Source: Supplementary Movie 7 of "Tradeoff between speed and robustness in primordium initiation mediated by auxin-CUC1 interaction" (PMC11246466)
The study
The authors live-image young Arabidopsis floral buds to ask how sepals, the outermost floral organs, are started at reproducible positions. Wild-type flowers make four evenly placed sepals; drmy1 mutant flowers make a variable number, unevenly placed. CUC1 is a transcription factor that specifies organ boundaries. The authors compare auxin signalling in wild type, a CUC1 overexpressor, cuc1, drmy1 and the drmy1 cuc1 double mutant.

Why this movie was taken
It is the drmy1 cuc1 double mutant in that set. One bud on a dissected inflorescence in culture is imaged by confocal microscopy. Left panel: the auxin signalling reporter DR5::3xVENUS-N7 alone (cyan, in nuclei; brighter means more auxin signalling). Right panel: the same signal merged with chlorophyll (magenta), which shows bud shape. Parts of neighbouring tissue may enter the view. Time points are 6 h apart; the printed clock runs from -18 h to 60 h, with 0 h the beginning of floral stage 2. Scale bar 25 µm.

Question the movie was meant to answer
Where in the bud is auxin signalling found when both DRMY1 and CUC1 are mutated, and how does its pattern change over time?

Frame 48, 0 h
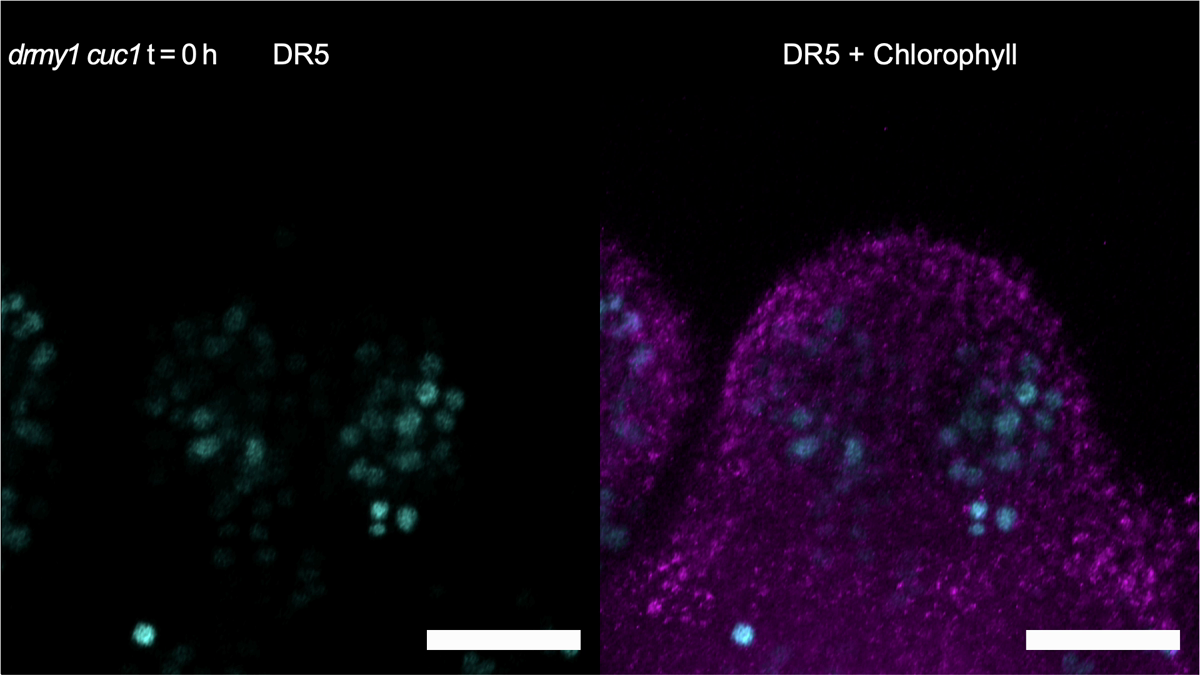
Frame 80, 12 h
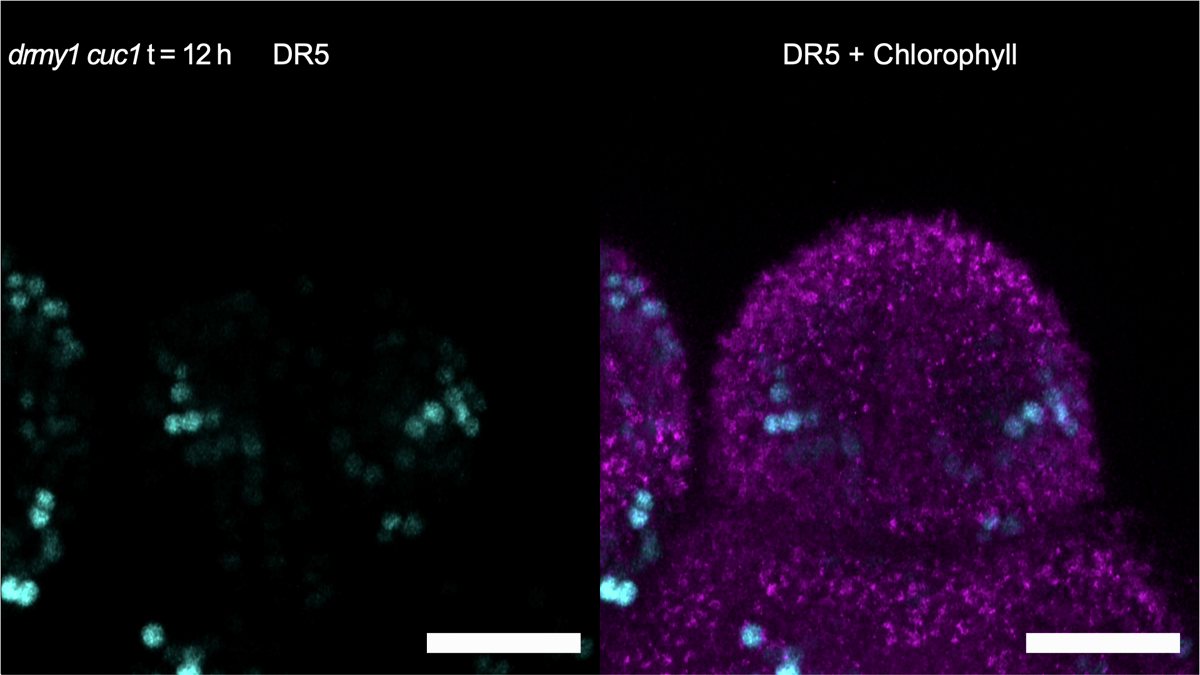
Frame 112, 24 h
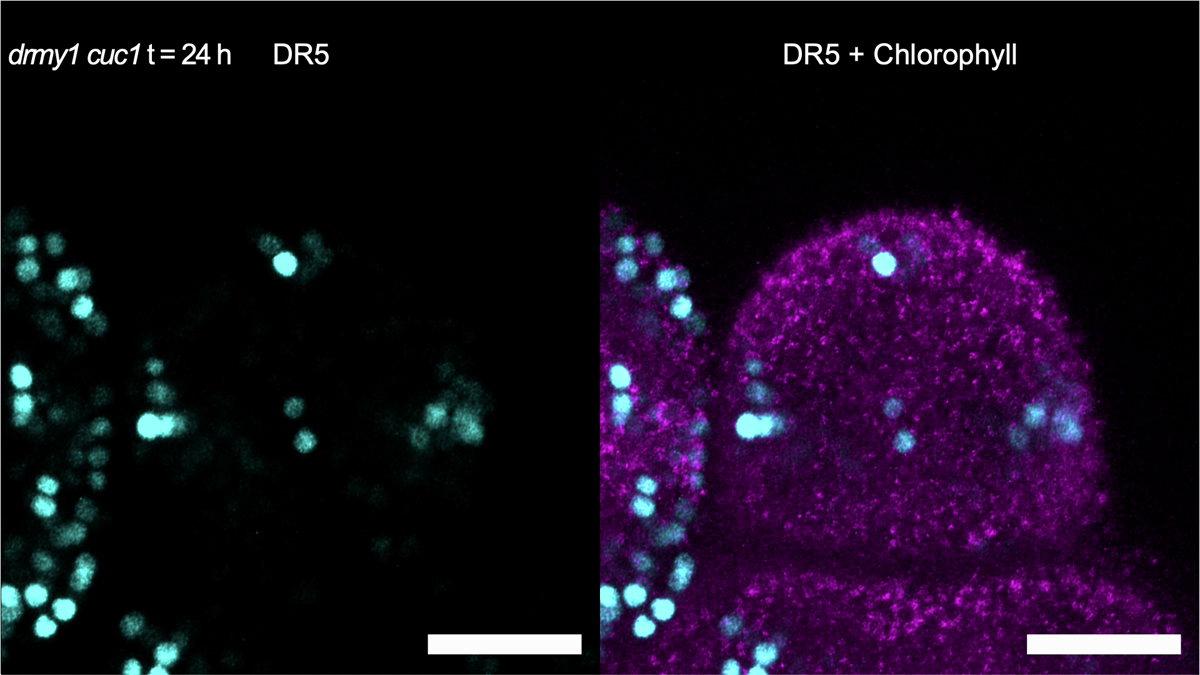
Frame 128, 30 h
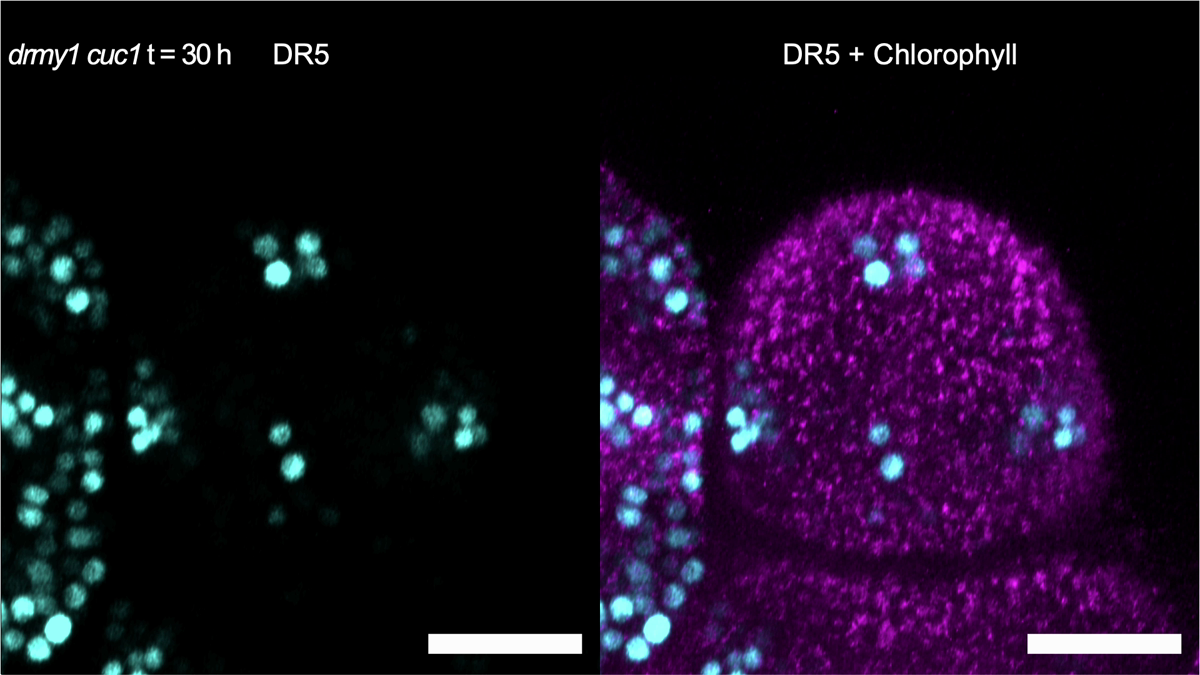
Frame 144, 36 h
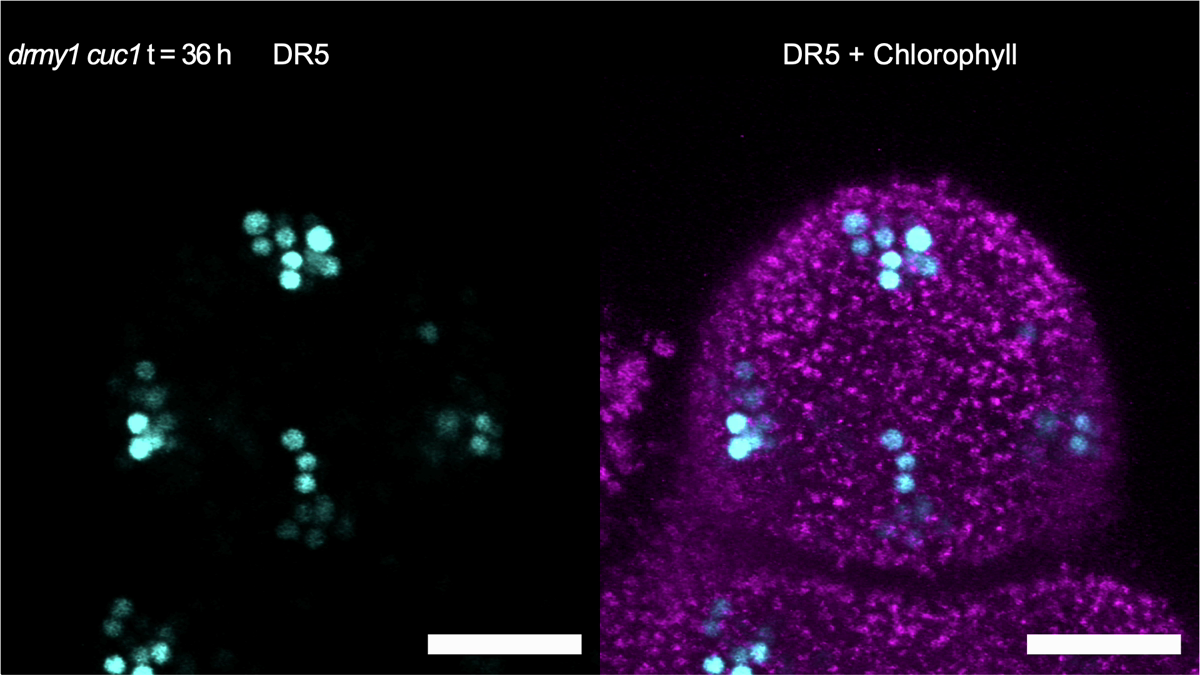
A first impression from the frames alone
The outer site begins as one cell switching on strongly from near silence, while the lateral sites condense from broad fields. Seen: at 12 h the outer flank has almost no response. At 18 h one nucleus there is among the brightest in the bud, with no graded field around it, and weaker neighbours follow at 24 and 30 h. The lateral sites instead emerge from wide, dim zones. Inference: the bud may make maxima in two ways, by condensing an existing field and by seeding from a single cell that is either more auxin-sensitive or simply first by chance. In drmy1 backgrounds, a one-cell seed could turn expression noise into a position error. A shared flux maximum with one cell crossing a threshold early would look the same, and 6 h sampling hides the rise.

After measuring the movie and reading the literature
Outer sepal site lights up from few cells
In five filmed Arabidopsis flower buds, eight outer or inner sepal sites could be scored, and all eight first lit up for the auxin reporter in one to three cells (a single cell in four), including in wild type, while the side sites were mostly broader early on; known cell-to-cell noise in this reporter could explain the lone first cells, but the cause was not tested here.

What cannot be tested comes first: these movies have no auxin sensor, no PIN1 and 6 h steps, with one bud per genotype, so why a first cell lights up is not decided here.

The observation is real. The movie has fourteen real time points. Between 12 and 18 h one outer nucleus in the drmy1 cuc1 bud rises from at most a faint 11 to a clipped 249 and holds 98% of the nuclear signal within 10 um; neighbours follow at 24 and 30 h. On the lateral sides, nuclei above 20% of the brightest fall from 9 and 15 to 3 and 3 by 24 h, though that count also drops when the top nucleus brightens. Two corrections: a dim, fading nucleus was already near the outer margin, and the inner site also starts abruptly, with two nuclei at 24 h.

I then counted onsets in all five DR5 movies. Eight of ten outer and inner sites could be scored. All eight began with one to three nuclei; four with one (outer in drmy1 cuc1, wild type and 5mCUC1; inner in wild type), four with two or three. The 5mCUC1 single depends on assigning one bright nearby nucleus to the lateral field; otherwise it is three of eight. Both wild-type sites start singly and the one scorable drmy1 site starts with three, so a drmy1-specific seeding error is not supported.

The lateral contrast is weaker than first written. Six of ten lateral sites narrow from at least nine to at most four nuclei: both in drmy1 cuc1 and wild type, one each in 5mCUC1 and drmy1, none in cuc1, whose right lateral is dominated by one nucleus from the start.

The simplest account, an inference at about 65%, is a small new response domain read by a noisy reporter. A later paper shows directly in wild type that DR5 carries strong intrinsic noise inside floral maxima, and that perceived auxin first fills an adaxial centre that separates into the laterals, then appears at outer and inner sites (PMC12092670). A hidden weak field under the clipped display floor and a true one-cell seed remain possible.

The source paper reports the order, laterals first, and Fig. 4 prints the 18 h frames with one or few nuclei labelled O. Supplementary Figs 2 and 5 add no onset count. Fig. 5 was read as caption only. What is left as new is a small count of cells at onset; it is mostly expected.

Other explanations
1. True one-cell seed recruiting neighbours (higher sensitivity or PIN1 pointing to one cell): about 10%. For: 4 of 8 sites start singly, and the first main-movie nucleus is still the brightest at 24 h (255 vs 69, 55). Against: 4 of 8 start with two or three; WT outer has near-equal nuclei 6 h later. PIN1 untested. 
2. One-cell seeding as a drmy1-specific source of position error: about 3%. Against: both WT sites start singly (2 of 2), while the one scorable drmy1 site starts with three; drmy1 cuc1 positions are reported robust (Fig. 4d). No position error was measured here. 
3. Hidden graded field under the clipped floor: about 20%; could coexist with the best explanation. For: background exactly 0, faint 12 h nucleus. 
4. Cryptic-bract cell reactivating: about 2%. Against: in WT the bract nuclei persist above a separate new outer nucleus; tracking in the main movie failed, so only position argues there. 
5. Debris, splice or focus artefact: under 1%; the cluster persists and grows to 60 h.

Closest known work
Nearest: PMC12092670 (opened). Same organ, stages and reporter promoter in WT: lateral maxima at stage 2a, outer and inner at 2b; R2D2 central region separating into laterals; intrinsic DR5 noise inside maxima. Left as new: only the count of nuclei at first appearance (1-3 at 8 of 8 scorable sites, five buds), not its cause. 
PMC11246466 (source, opened): reports the order and prints the frames. 
PMC7205470 (opened): in the shoot apical meristem DR5 starts nearly one plastochron after auxin build-up, so DR5 onset is not auxin onset; different meristem. 
PMC3264561 (opened): floral DR5, adaxial signal inherited from earlier DR5 cells, medial peaks before lateral at stage 3; coarser, different order. 
PMC4071828 (opened): DRNL marks sepals abaxial, lateral, adaxial; different marker and order. 
PMC13334086 (search snippet only): lateral-root founder variation; a lead.

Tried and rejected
Splice, focus and debris artefact rejected. Affine registration of 12 to 18 h failed (22 of 54 matched) and is not used. First lateral windows for the main movie were misplaced, redone in checks. A strict one-cell rule was rejected (4 of 8 sites). A strict lateral-condenses rule across genotypes was rejected (6 of 10 lateral sites). 5mCUC1 outer at -6 h: the box also contains a brighter nucleus (254), which I assign to the edge of the left lateral field; if it belongs to the outer site, that site starts with two and the single count drops to 3 of 8. drmy1-specific reading rejected because both WT sites start singly.

